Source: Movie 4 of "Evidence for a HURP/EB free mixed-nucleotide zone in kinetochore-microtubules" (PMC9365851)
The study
The authors film HURP in dividing human cells, and study purified HURP on microtubules, to learn what determines where it binds on kinetochore-fibres, the microtubule bundles attached to kinetochores.

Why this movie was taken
To follow HURP and kinetochores through the whole cell volume over time. It shows a living hTERT-RPE1 cell (human retinal pigment epithelial), in metaphase at the start, with no drug treatment described. HURP is endogenously tagged with EGFP; HaloTag-CENP-A, labelled with TMR dye, marks kinetochores. The caption says HURP red and CENP-A green, but the colours appear to be the reverse: green for EGFP-HURP, magenta for the CENP-A spots. Lattice light-sheet imaging, 90 planes 308 nm apart, one volume about every 4.14 s; printed clock 00:00 to 09:35 (min:s), timepoints 1 to 140. Single panel with an x/y/z axis marker; no scale bar seen. The file has more distinct frames than timepoints, so the view may change or sections may repeat; this is unsure.

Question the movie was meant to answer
Where is HURP relative to the kinetochores, and does its distribution change over time as they move?

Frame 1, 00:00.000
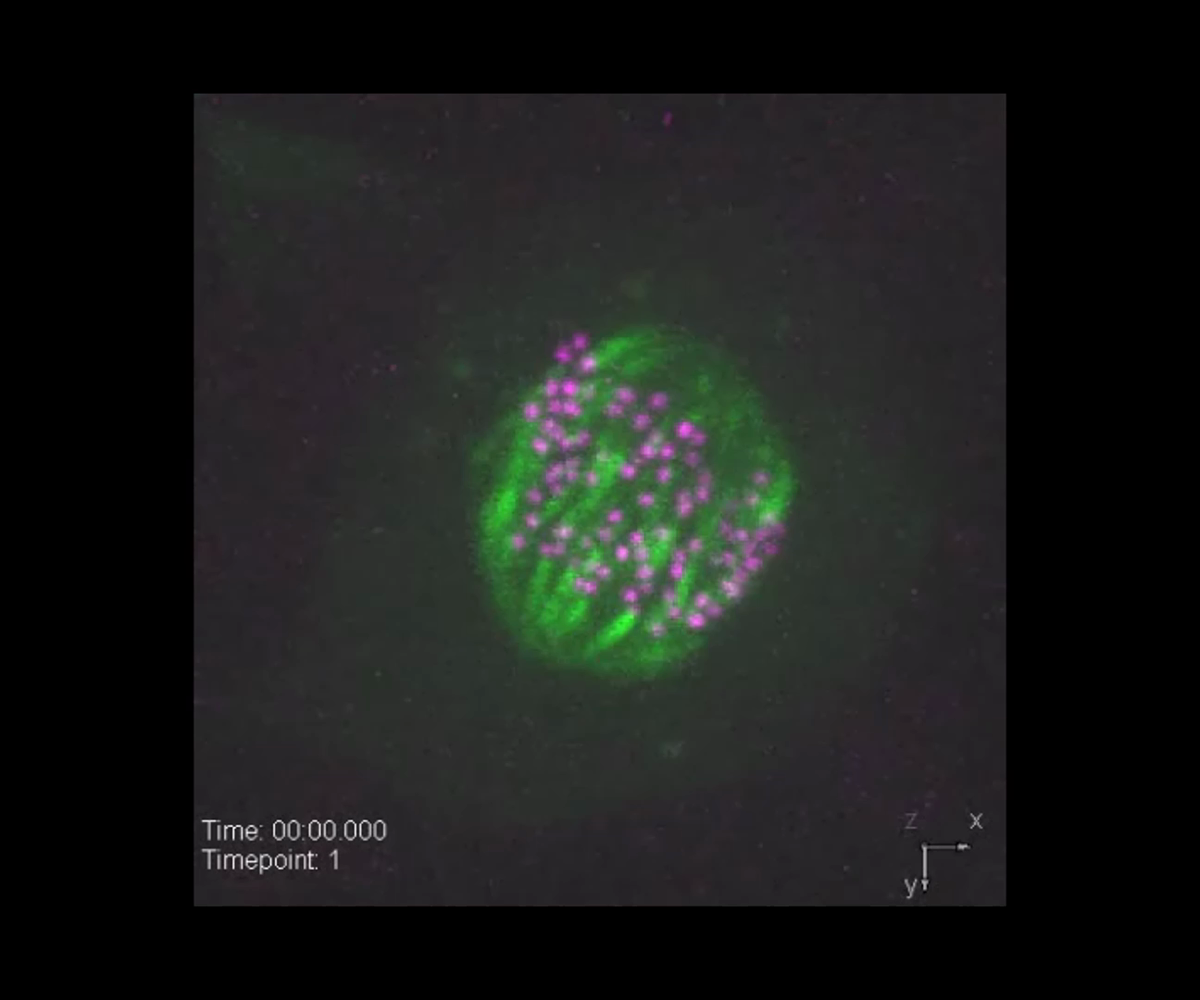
The cell is in metaphase, holding its duplicated chromosomes on a bipolar spindle until anaphase. Each sister chromatid carries a kinetochore built on CENP-A chromatin, and each kinetochore captures the plus ends of a microtubule bundle, the k-fibre, that runs toward one pole. As those plus ends grow and shrink, sister kinetochores are pushed and pulled along the spindle axis, so the lattice just behind them is constantly rebuilt. HURP binds microtubules there; earlier work showed that it stabilises k-fibres, and that Ran-GTP made around chromosomes frees it from importin-β, favouring binding near them. The experiment asks whether HURP stays fixed on the fibre or redistributes as kinetochores move, which would suggest that it reads the state of the microtubule.

At this moment, EGFP-HURP coats short, roughly parallel stretches of k-fibre and is weak in the surrounding cytoplasm. Several streaks end beside CENP-A spots and fade away from them, without forming one bright focus at a pole. The many CENP-A spots, some apparently in sister pairs, spread widely across the spindle, probably because the metaphase plate is tilted and projected through depth. That overlap also makes any gap between HURP and a kinetochore hard to judge here, and one frame cannot show movement.

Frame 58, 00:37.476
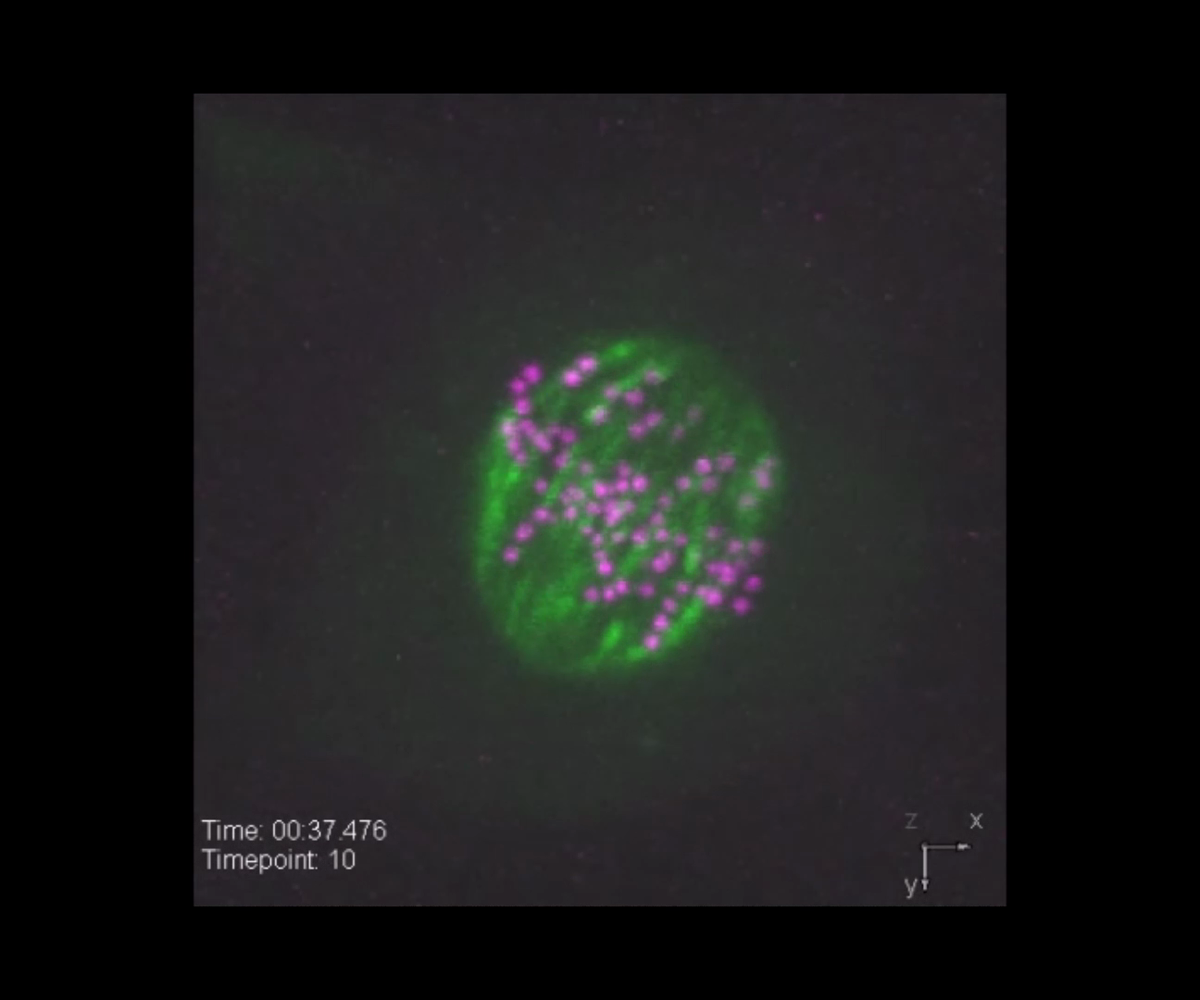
The cell stays in metaphase, and its bioriented chromosomes move mainly along the spindle axis, each pair on its own schedule. Over 37 s some kinetochores travel toward one pole while others travel toward the opposite one. One pair in the lower-left half-spindle, for example, moves poleward by about one sister-pair spacing. Only close neighbours, including sisters, tend to move together, while the HURP-coated spindle keeps nearly the same length and width. This fits independent k-fibre growth and shrinkage better than a turning spindle, although a small tilt could add to it. In other RPE1 cells sister pairs oscillate with a period of about 84 s (PMC12935310), so this interval covers roughly half a cycle.

HURP remains in streaks along the fibres on both sides of the kinetochores, so the zone persists as they move. Several streaks on the lower-left pole side become shorter and more diffuse as some kinetochores there shift toward the equator. This could mean that newly grown lattice carries less HURP, or simply that the fibres tilt in depth. Sisters remain paired, with no sign of anaphase.

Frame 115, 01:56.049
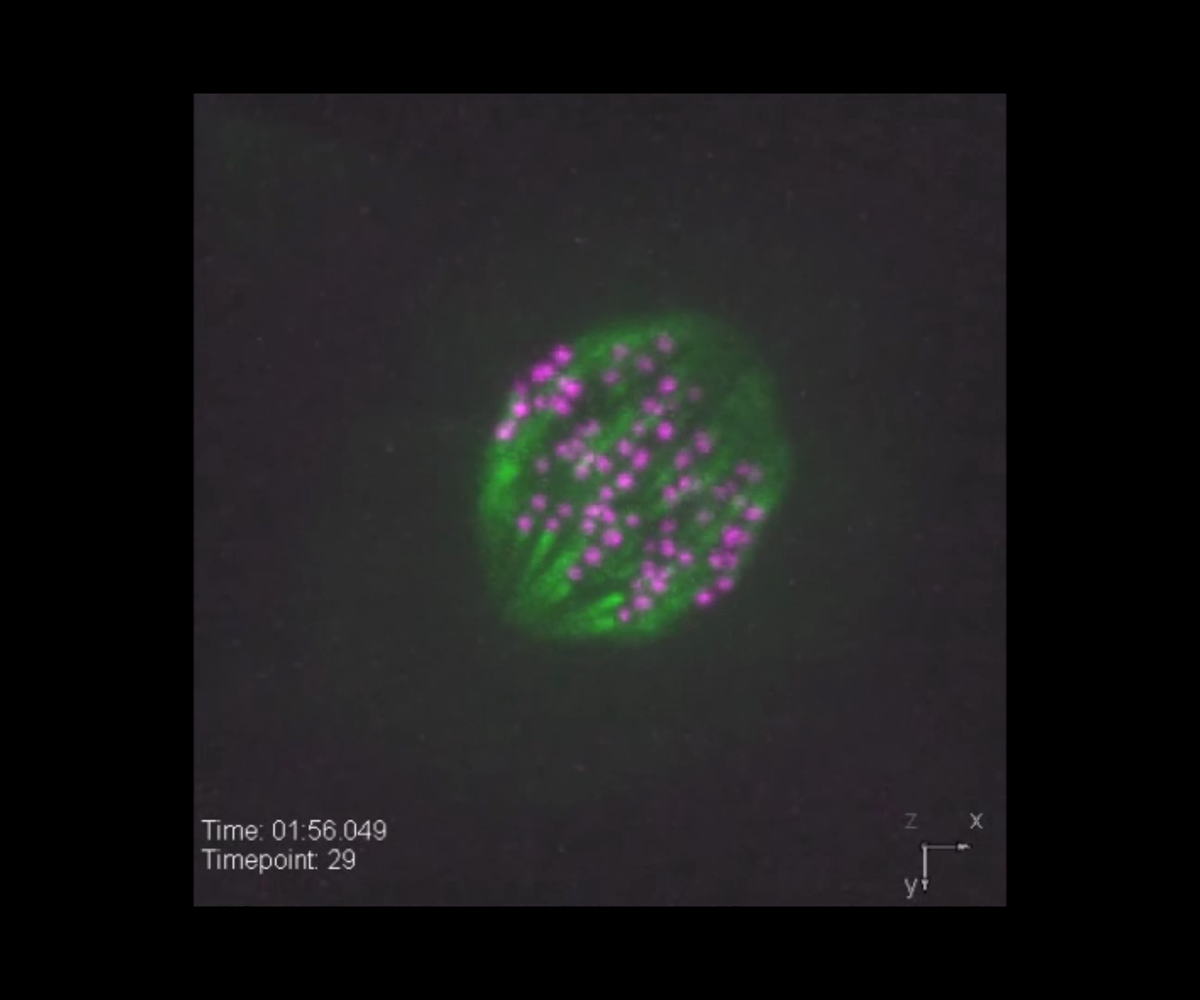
Sister kinetochores reverse direction along the spindle axis, as expected of metaphase k-fibres that switch between shrinking and growing. The lower-left pair that had been moving poleward turns back toward the equator soon after this interval begins and crosses more than one sister-pair spacing. Across the kinetochores followed since the start, movement in one direction tends to be reversed about 40 s later, whereas motion across the axis shows no such reversal. That matches the half-period reported in other RPE1 cells (PMC8629432). Because the pairs are out of step, the loose central cluster opens into a broad band without any sister separation. The whole spindle also drifts about one sister spacing along its axis and swivels slightly.

K-fibres of the lower-left half-spindle sharpen into streaks that converge toward a pole, while the opposite half grows dimmer and fuzzier, probably because its fibres lie deeper or steeper. Several streaks are brightest just poleward of CENP-A spots and fade before the fibres meet, so HURP marks the kinetochore-proximal part of the k-fibre rather than its whole length. Some start a little short of the spot, but overlap in depth makes that gap uncertain here.

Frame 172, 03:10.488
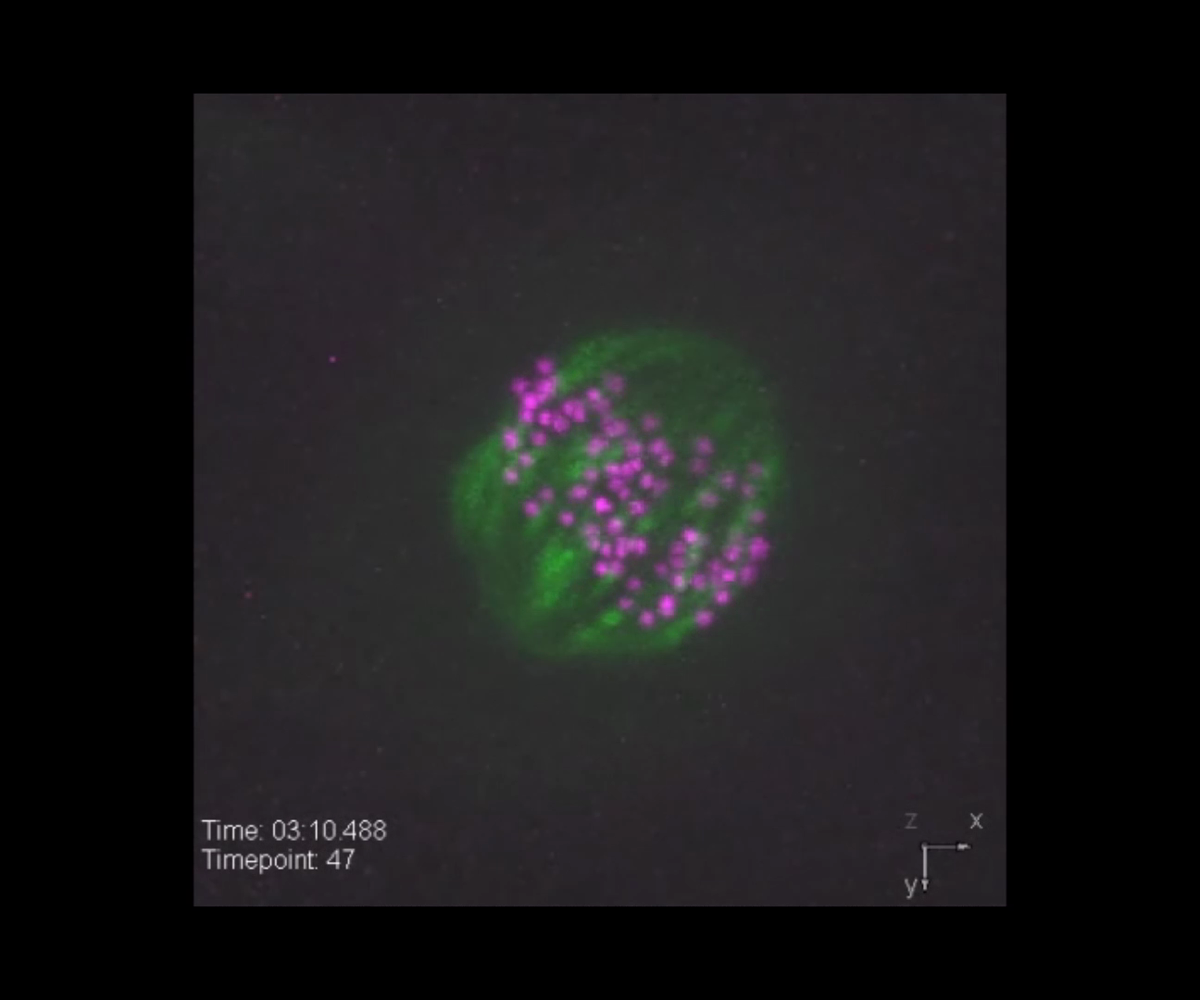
The metaphase plate thins as chromosomes gather nearer the equator. Over about 74 s the spread of kinetochores along the spindle axis falls by roughly a fifth, with CENP-A spots withdrawing from both pole-facing sides, while the HURP-coated spindle keeps its overall length. A plate merely turning toward edge-on should also change the projected spindle, so better alignment is the simpler reading, though some coherent sideways shift suggests a small tilt too. In other RPE1 cells the plate narrows before anaphase, mainly because oscillating pairs centre themselves on it (PMC12935310). Sister pairs continue to move in opposite directions from one another, although their reversals look less regular here than before.

HURP lies on both sides of the plate: in broad patches toward the lower-left pole, and in fainter parallel streaks beside the kinetochores on the far side. It therefore marks k-fibres of both half-spindles. EGFP across the spindle is now about half its starting level, a gradual fall in an otherwise steady spindle that is best explained by bleaching, though some loss of HURP cannot be excluded. The band remains single, so there is no sign of anaphase.

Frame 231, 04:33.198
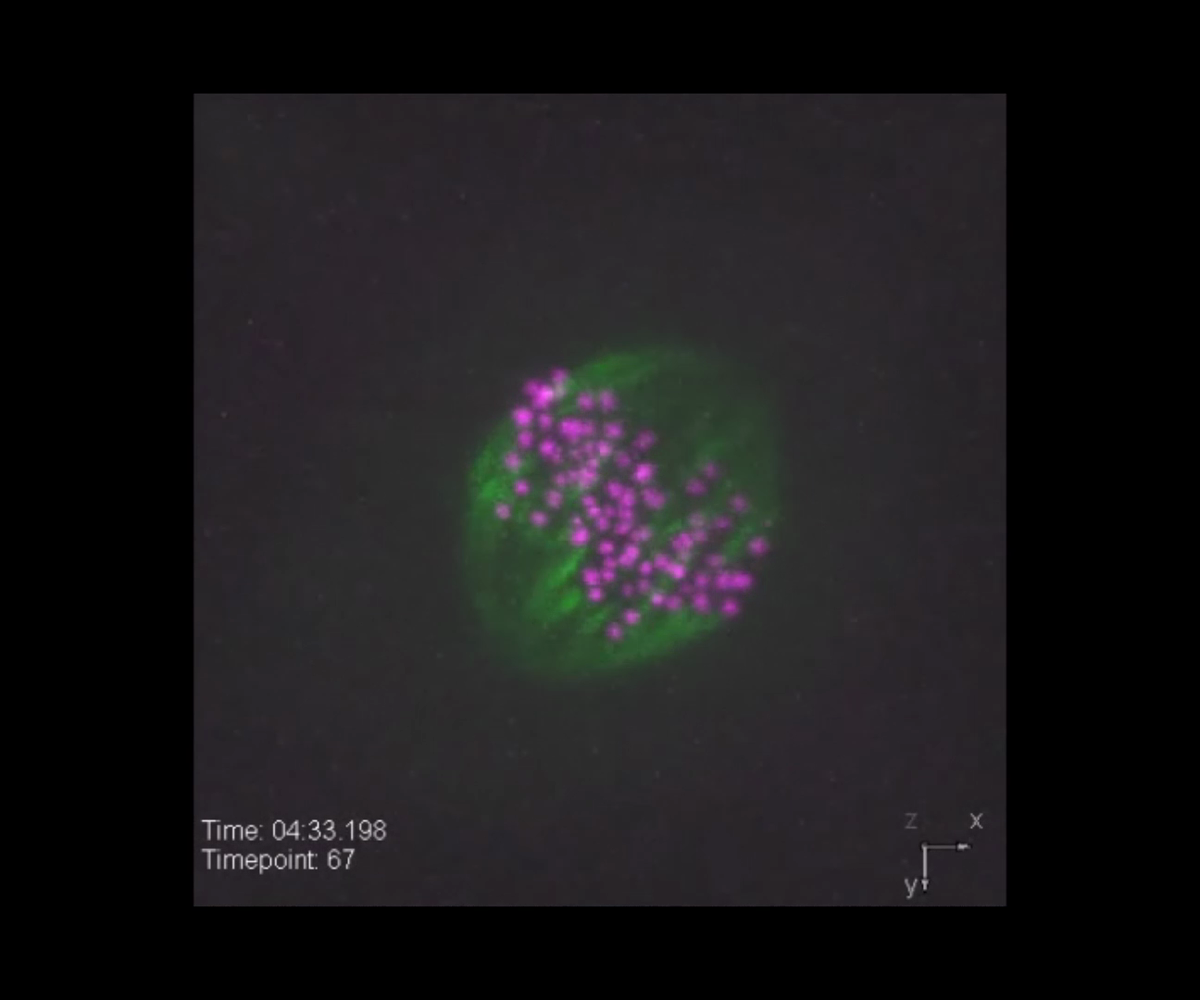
The cell remains in metaphase, with sister pairs oscillating while the plate tightens further. The CENP-A band loosens slightly around 03:55 to 04:04, when several upper kinetochores line the spindle's flank around an emptier patch. It then draws together, as kinetochores on both sides move toward the equator, and becomes narrower than at 03:10. Roughly equal numbers move toward each pole, reversals again come about 40 s apart, and the spindle outline hardly changes. Individual chromosomes swinging out of step therefore account for these rearrangements better than a rocking spindle, though a little tilt may contribute.

HURP keeps its kinetochore-proximal zone but does not simply ride along with each kinetochore. In followed pairs from the start of metaphase onward, HURP is on average concentrated close behind kinetochores moving poleward, whose fibres should be shortening. Behind those moving away from their pole, whose fibres should be growing, the near part is relatively weaker and the signal flatter, most clearly in the lower-left half-spindle. HURP probably occupies newly added lattice only after a delay, although overlapping fibres make this an average tendency. Sister sets have not separated.

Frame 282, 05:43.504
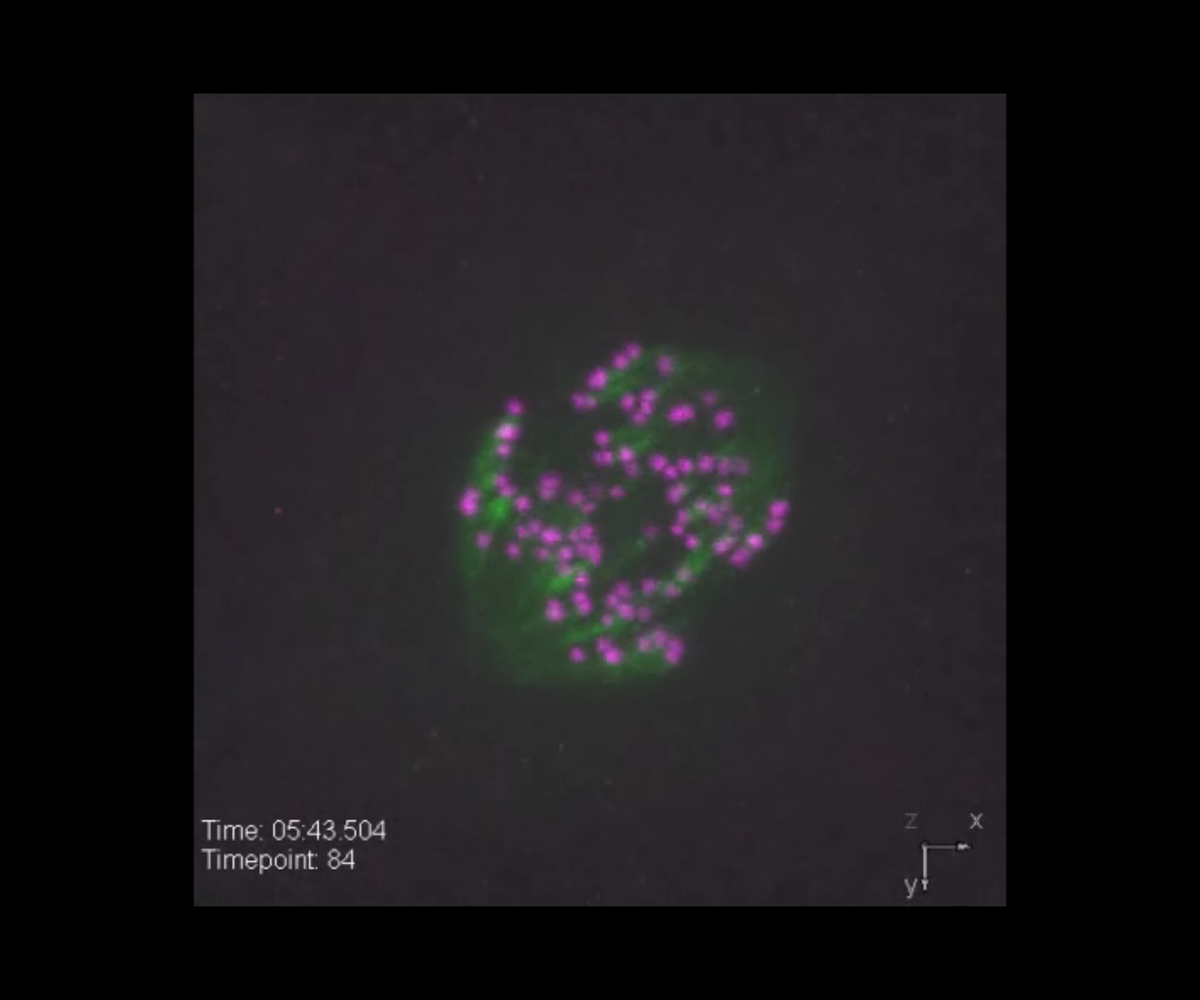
The cell has entered anaphase: sister chromatids have let go and their kinetochores are being drawn toward opposite poles. The CENP-A band is at its narrowest near 04:45, begins to broaden by about 05:06 and is split by a gap from about 05:31, leaving sets that face the lower-left and upper-right poles at 05:43. Several followed sister pairs hold their metaphase spacing until about 05:06 and then separate, which tilt could not produce across the whole plate. In other cells, APC/C activation frees separase to cut cohesin, and k-fibres then shorten as kinetochores move poleward.

The lower-left kinetochores advance into territory that HURP streaks occupied. HURP persists in short bright stretches beside the leading flank kinetochores, while much of the more distant signal fades. One streak along the lower edge of the gap starts at a trailing CENP-A spot and runs toward the upper-right pole, so it is that kinetochore's k-fibre rather than a bridging bundle. HURP thus stays near moving kinetochores as their fibres presumably shorten, but whether it redistributes or partly detaches remains open.

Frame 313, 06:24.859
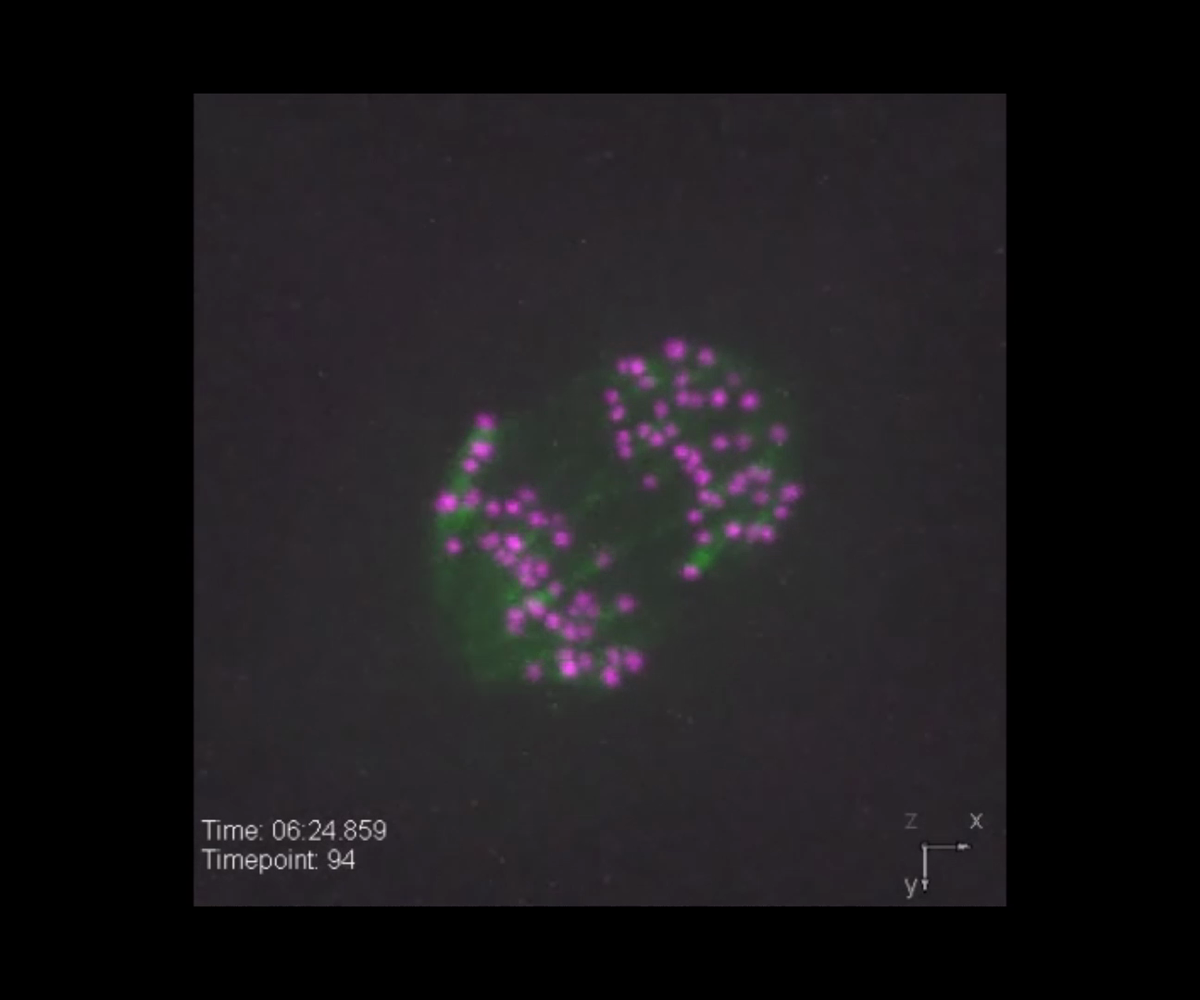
Anaphase is now clear: the sister kinetochores have formed two sets that draw apart steadily, with an almost empty zone between them by 06:12 and only a few trailing spots. From 06:04 the lower-left set keeps a nearly constant distance from the outer edge of its HURP-marked half-spindle while both shift outward, so pole separation (anaphase B) already contributes, though no pole is marked to confirm it.

One pair in the lower part of the gap, probably sisters, is still near metaphase spacing at 06:04 and about three times as far apart by 06:24. It lags most pairs by much more than the 16 s spread in onset typical of RPE1 cells (PMC8629432). The upper-right member keeps a compact HURP stretch directly against its poleward side, and HURP similarly accompanies the flank kinetochores of the lower-left set. A fainter straggler deeper in the gap has no comparable stretch.

HURP dims across the wider half-spindles, leaving short kinetochore-proximal stretches and very faint lines through the midzone. Its brightest signal now falls several times faster than in metaphase, too fast for the earlier rate of bleaching alone. Redistribution, partial detachment and poleward fibre sliding all remain possible.

